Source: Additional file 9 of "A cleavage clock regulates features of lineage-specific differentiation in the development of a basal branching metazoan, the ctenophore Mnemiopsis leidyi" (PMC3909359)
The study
The authors stop cell division in early Mnemiopsis embryos with cytochalasin B, which blocks cytokinesis but not nuclear division, and test whether two specialised cell types, comb cells (motile compound cilia) and photocytes (light-producing cells), still differentiate, and from which cell lineages.

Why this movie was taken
It tests for photocyte differentiation in a live cleavage-arrested embryo. Photocytes contain luciferase-like photoproteins. Embryos were kept in darkness for 10 to 20 min, then lit with blue light through a GFP filter set, which stimulates any photoprotein to emit light; exposures were 0.5 to 1 s. Single greyscale panel; bright signal may be photoprotein light, over a dim background image of the cells. The caption matches it to Figure 7C (E-lineage cells labelled with DiI at the 8-cell stage, arrested at the 16-cell stage), but the figure legend matches it to 7F (arrested at the 16-cell stage, no DiI mentioned), so DiI labelling is unsure. Frame interval, embryo age and scale are not given.

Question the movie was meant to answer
Is there any photoprotein light in a cleavage-arrested embryo under blue illumination, and if so, where is it and how does it change over time?

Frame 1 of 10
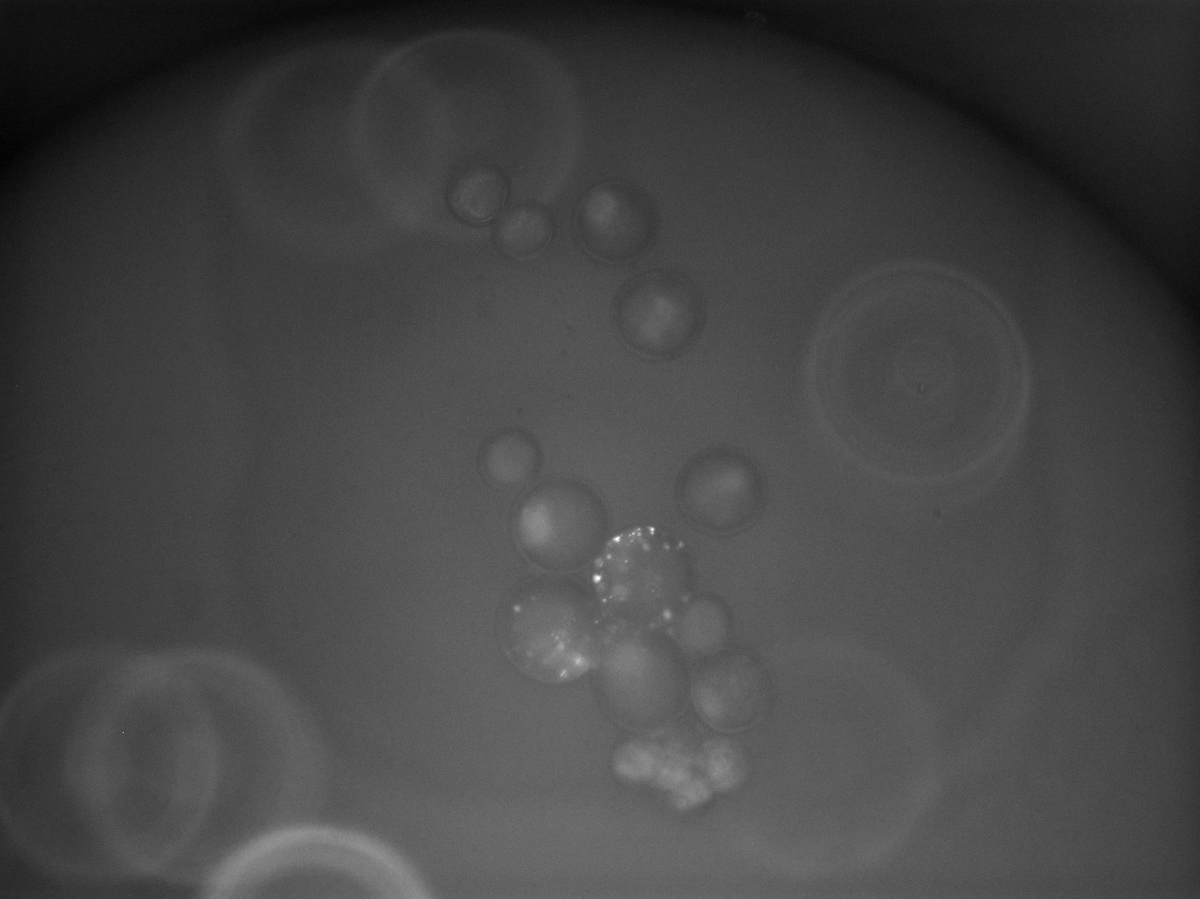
A *Mnemiopsis* embryo has been held at roughly the 16-cell stage with cytochalasin B, which disables the actin-based division furrow while nuclei can keep dividing. Blastomeres therefore stay whole and may become multinucleate, while the maternal factors they inherited can still drive differentiation. Eight large and four small rounded, partly separated cells are visible, consistent with macromeres and some of the micromeres, beside a clump that is probably damaged cells or fragments.

In normal ctenophore development, light-producing ability passes to the M lineage, whereas E descendants contribute comb cells. Photocytes hold calcium-triggered photoproteins that bind coelenterazine and oxygen. Light inactivates ctenophore photoproteins, reversibly in the living animal once it is back in the dark (PMC3570280), so the dark period lets active photoprotein build up. The test is whether an undivided blastomere has made it.

Two neighbouring large cells are already the candidates at this first exposure: they carry bright puncta, in one mostly around the rim and in the other clustered near one side. Photoprotein light could well look like this, because the paper's untreated control also starts with compact bright clusters and points. DiI in membrane or endocytic vesicles, or autofluorescent granules, could look similar, although DiI in the paper's labelled embryo fills whole cells instead. The softer patches inside other cells are probably yolk autofluorescence. One exposure cannot tell these apart; how each signal changes under the light should help.

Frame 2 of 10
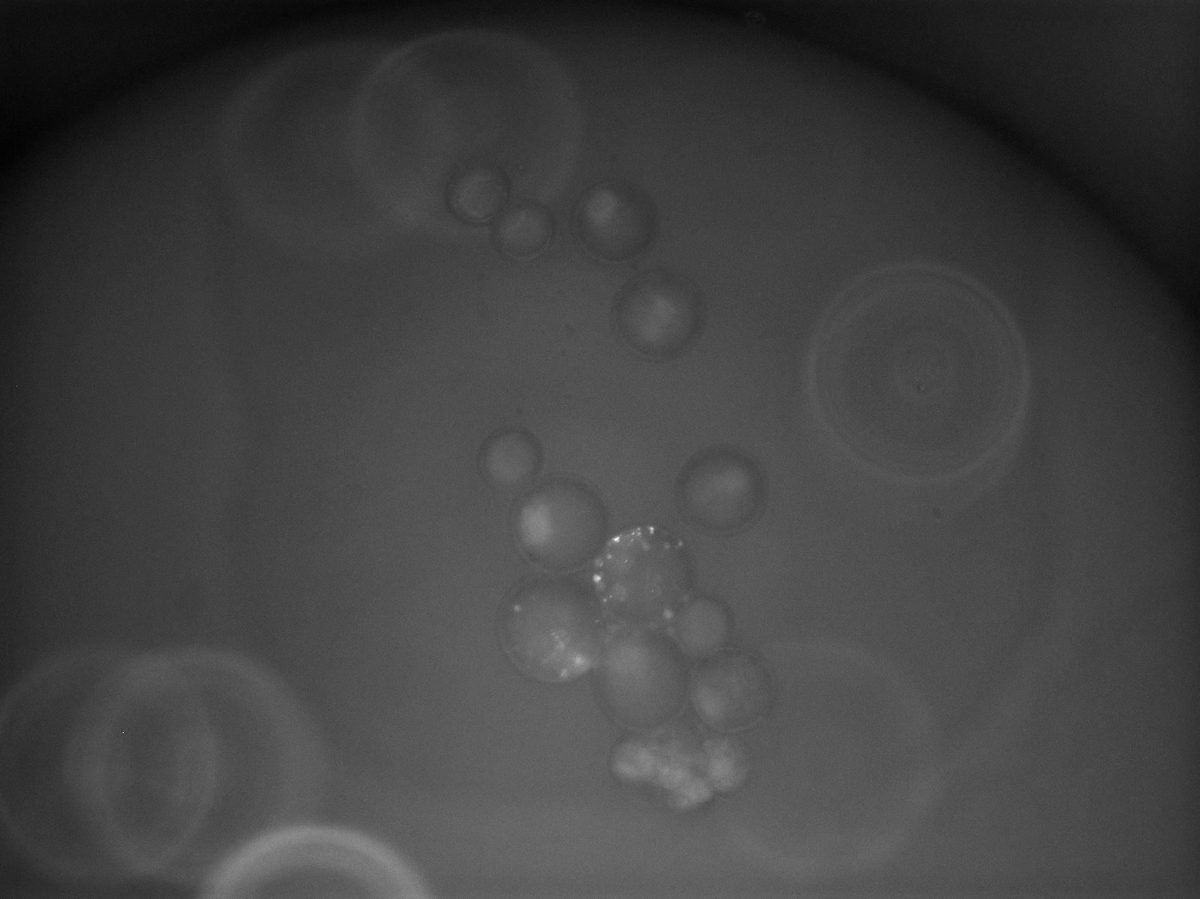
The two speckled macromeres are losing signal, as they would if their photoprotein store was already emitting at the first exposure and is now being spent. A typical punctum has lost about a third of its brightness in one frame, while the medium has dimmed by only about 4% and the diffuse patch in the neighbouring unspeckled cell stands out from its cytoplasm as before. The loss therefore belongs to the puncta, not to the illumination.

Each photoprotein molecule gives light once and must then be recharged with fresh coelenterazine, and light also inactivates it, so a dark-adapted store should be brightest at the start and then run down. The untreated control embryo behaves the same way, brightest in its first frame and fading from there. A bleachable dye or granule pigment would also fade selectively, so this step favours photoprotein without proving it.

The puncta keep their positions and no other blastomere brightens. The steady diffuse patch fits yolk or other autofluorescent cytoplasm.

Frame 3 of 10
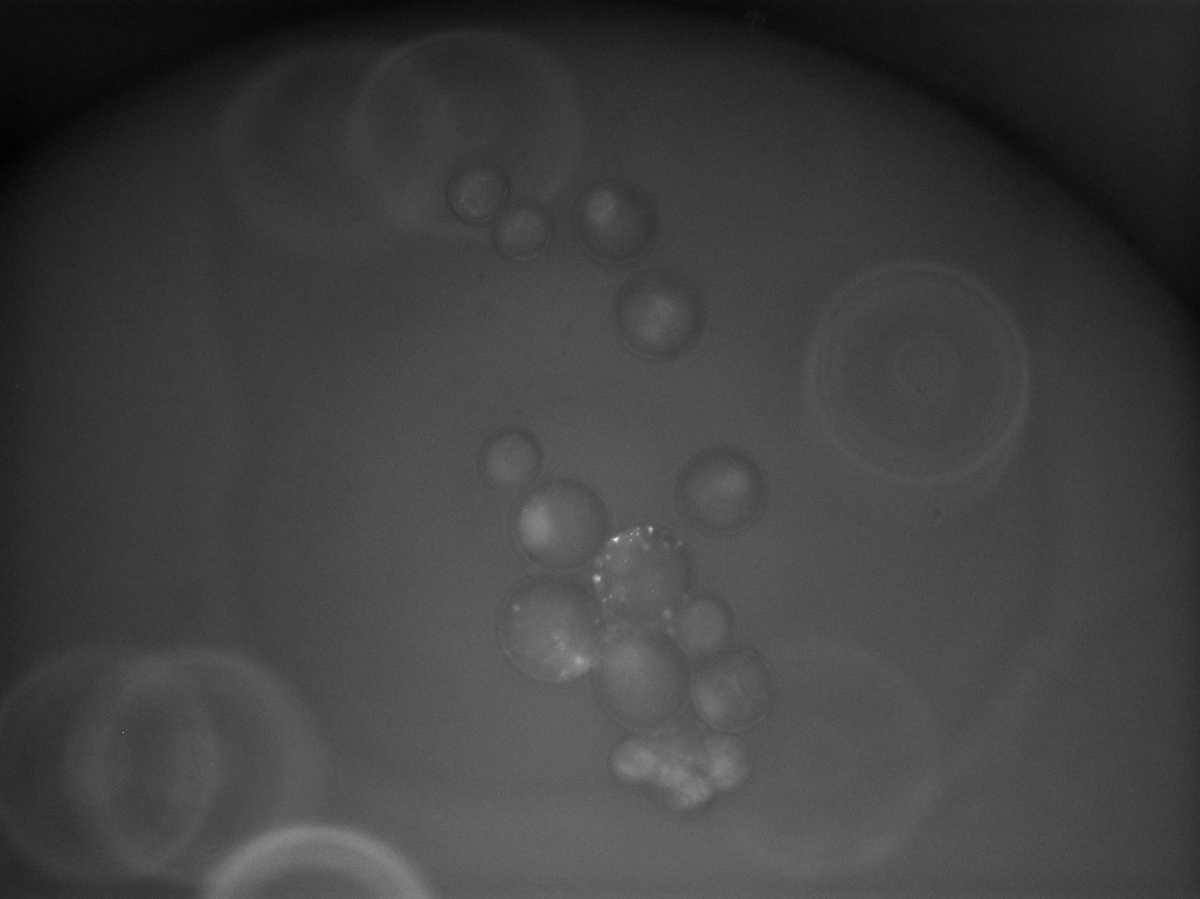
The speckled macromeres keep spending or losing their signal: a typical punctum now has a little over half of its first brightness, while the medium is down only about 6%. Photoprotein being used up should dim only the cells that contain it, and that is the pattern here, with the diffuse patch in the unspeckled cell almost unchanged against its own cytoplasm. Bleaching of a dye or pigment confined to the puncta remains the main alternative.

The puncta keep their arrangement as they fade, with most of those in one cell near its edge. The source is therefore probably held in the cortex or in slow-moving vesicles, and is not spreading through the cytoplasm. Cytochalasin B, by disrupting actin, could limit short-range vesicle transport, but an interval too short to show movement would look the same. The cells also keep their rounded shapes and contacts, with no new furrow visible, as expected if cytokinesis is still blocked.

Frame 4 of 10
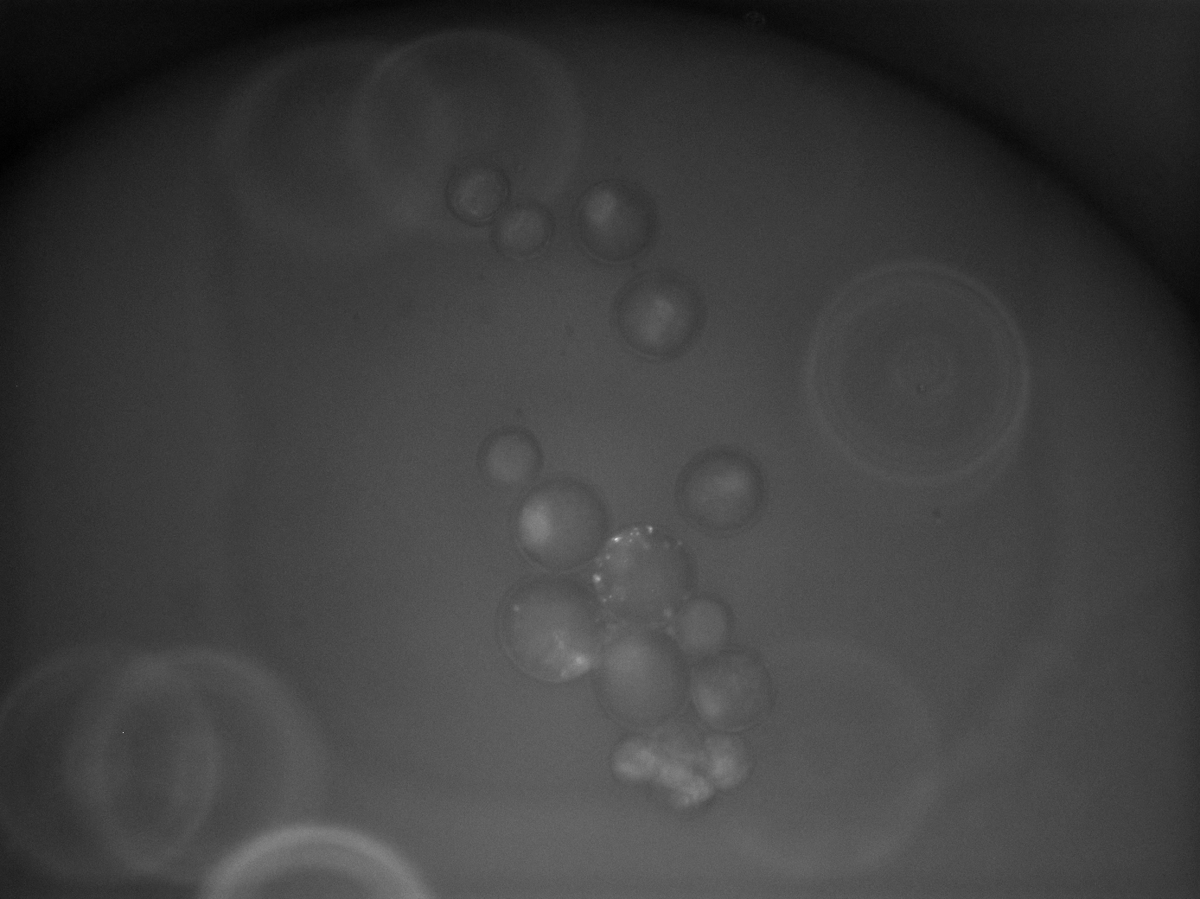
The light-spending pattern continues in the speckled macromeres: a typical punctum is below half of its first brightness. In the cell with rim puncta, the bright spots and the faint ones have fallen in parallel, by a similar fraction each frame. That is what a fixed store running down, or bleaching at a steady rate, would produce. A focus change fits poorly, because the cell outlines and the neighbour's diffuse patch stay equally sharp.

The two speckled cells now begin to differ. In the neighbour the fine spots fade like those on the rim, but its largest spot keeps about two thirds of its brightness and has almost stopped falling. That spot may hold a larger store, or a second, more stable material such as autofluorescent cytoplasm may underlie it.

No other blastomere gains light. The cells neither divide nor separate further, and the clump shifts only slightly.

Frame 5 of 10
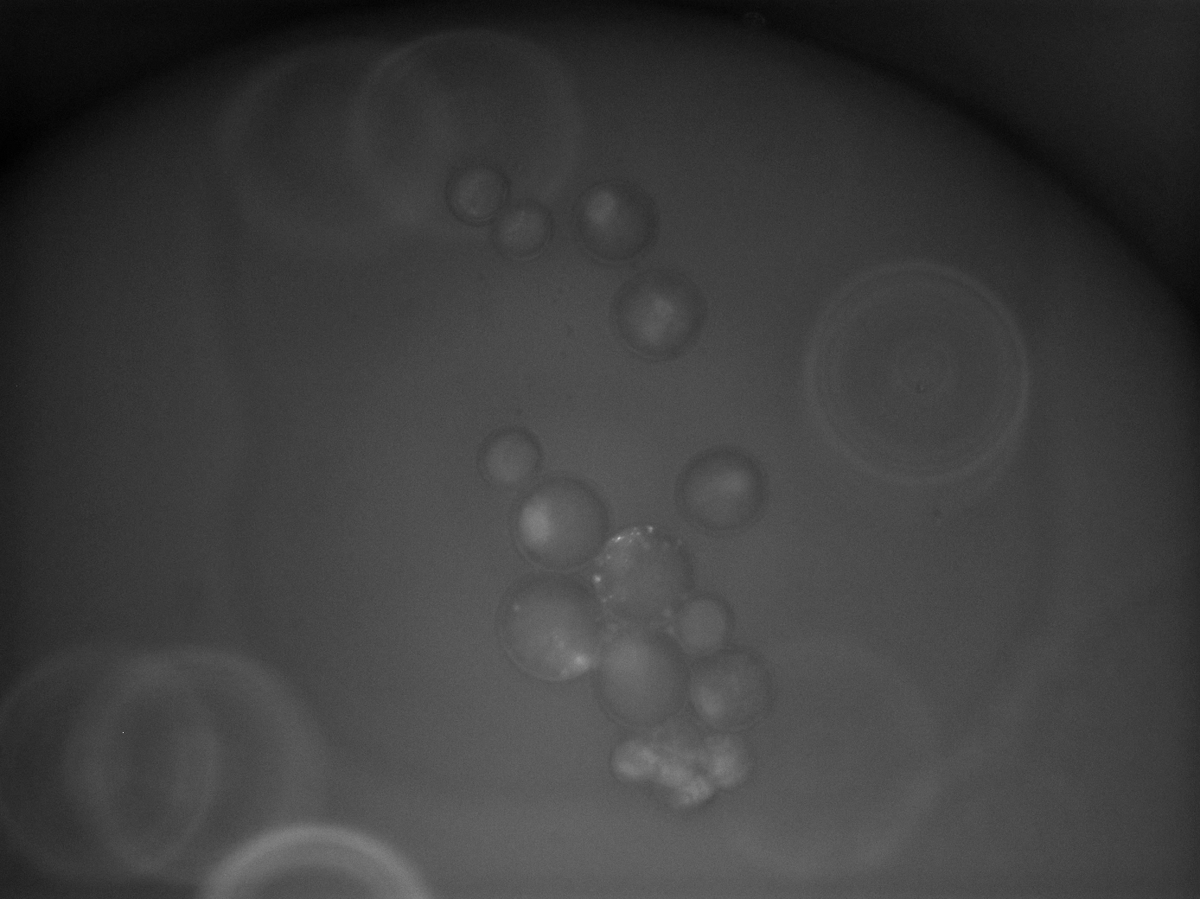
The speckled macromeres have now lost about two thirds of the light in a typical punctum, still with every spot in its place and no rise in any other cell. The diffuse patch in the adjacent unspeckled cell holds its contrast within about 5%. This one-way fall from the first frame fits a dark-charged photoprotein store running down under blue light, as in the untreated control, and does not need an earlier rise. Bleaching of a dye or pigment could follow the same course.

The scattered spots are not evidence against photoprotein. The control's light also comes from compact clusters and single points, although there the points may be whole small cells or parts of them. In one undivided blastomere, such spots suggest that the source is packed into vesicles or cortical patches. DiI is only weakly excited by blue light, but dim spots could still be dye bleeding through this filter set.

The blastomeres stay round and undivided, and only the loose clump shifts a little.

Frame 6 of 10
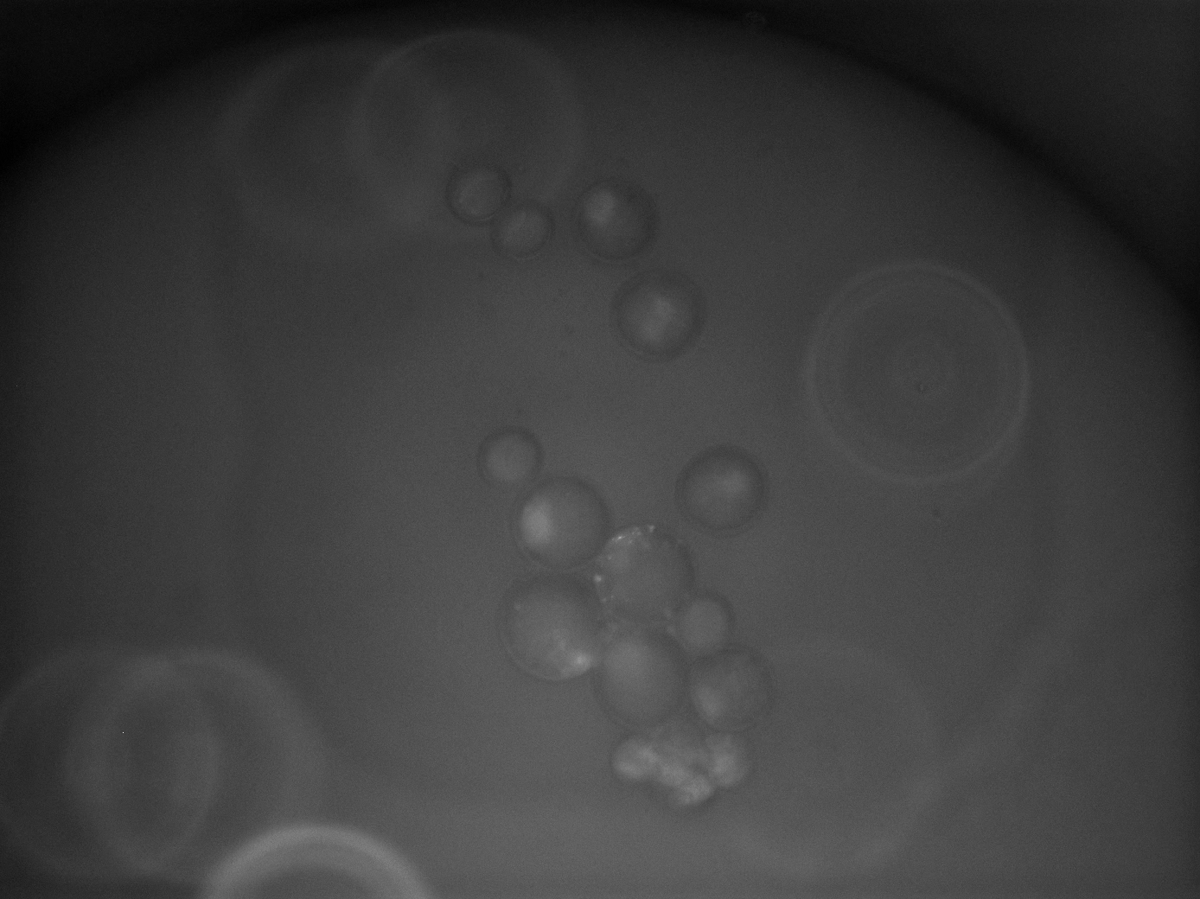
The speckled macromeres are close to exhausting most of their puncta: a typical spot retains a little under a third of its first brightness. The diffuse patch in the adjacent unspeckled cell has barely changed, and the medium is only about 10% down, so the loss remains strongly selective for the puncta.

Two processes could produce that. A photoprotein store that was charged in the dark and already emitting at the first exposure would run down like this, each step smaller as less remains. Bleaching of DiI or a granule pigment under repeated blue exposure would give the same curve. Fading alone cannot separate them; recovery after another dark period would favour photoprotein. The largest spot of the clustered cell again falls more slowly than the rest, so its source may be partly different.

The cells remain round and undivided, and the clump creeps slightly further round without any resolved beating.

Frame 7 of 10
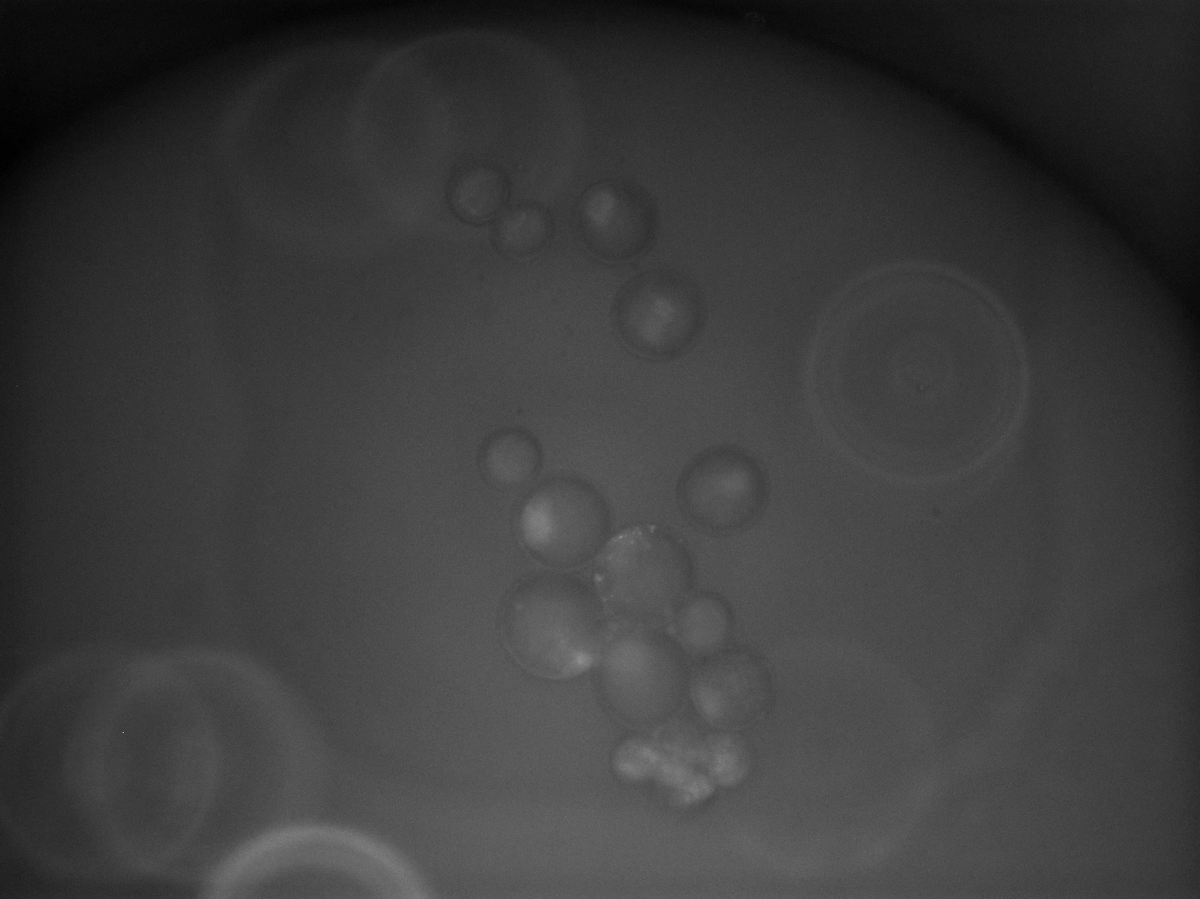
The arrested blastomeres add no new light, and the selective loss continues at much the same fractional rate. A typical punctum is down to between a fifth and a quarter of its first brightness, while the largest spot of the clustered cell keeps about half and the diffuse patch in the adjacent unspeckled cell persists. Each fading spot stays where it was, so the signal is being lost in place, with no sign that it spreads through the cytoplasm or moves between cells. That suits both gradual exhaustion of packaged photoprotein and bleaching of dye or pigment in vesicles or cortex.

The steady patch may mark cytoplasm unevenly distributed within the undivided cell, perhaps yolk crowded to one side, rather than active photoprotein. The cells stay round, without new furrows, and the clump is essentially unchanged in this step.

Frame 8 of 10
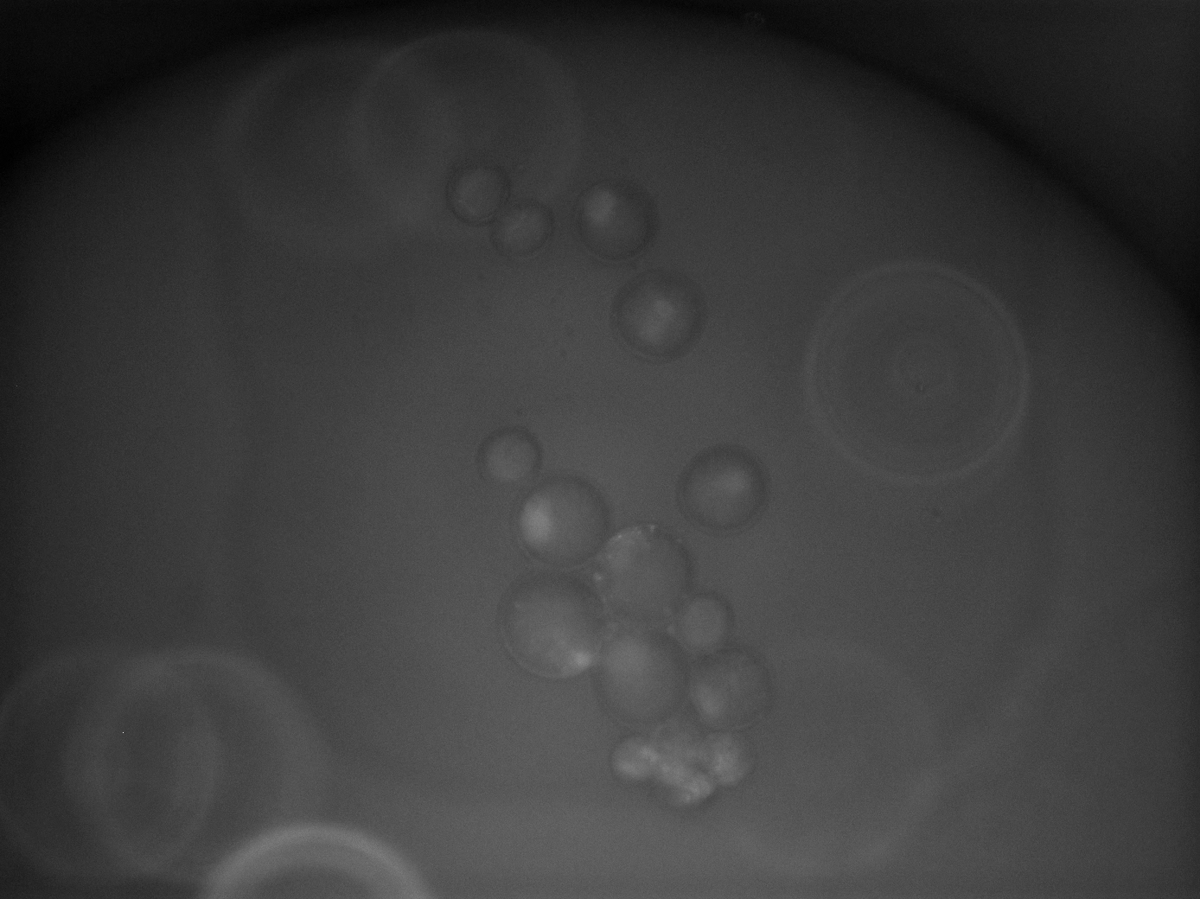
The rim puncta of one speckled macromere are nearly spent, now barely above its cytoplasm, and the small spots around the main cluster in its neighbour have gone the same way. The main cluster spot remains at a little under half its first brightness, and the diffuse patch in the adjacent unspeckled cell is almost unchanged, so it probably has a different source, such as yolk.

The rim-punctate cell has faded by nearly the same fraction at each step and is approaching zero, as a single fixed store would. The clustered cell is instead levelling off above zero, which suggests two components, one exhaustible and one stable. The stable part need not be photoprotein, although a few points in the untreated control also stay lit late. Bleaching of DiI or a granule pigment could still explain the exhaustible part.

The cells remain round and undivided, and the clump barely changes.

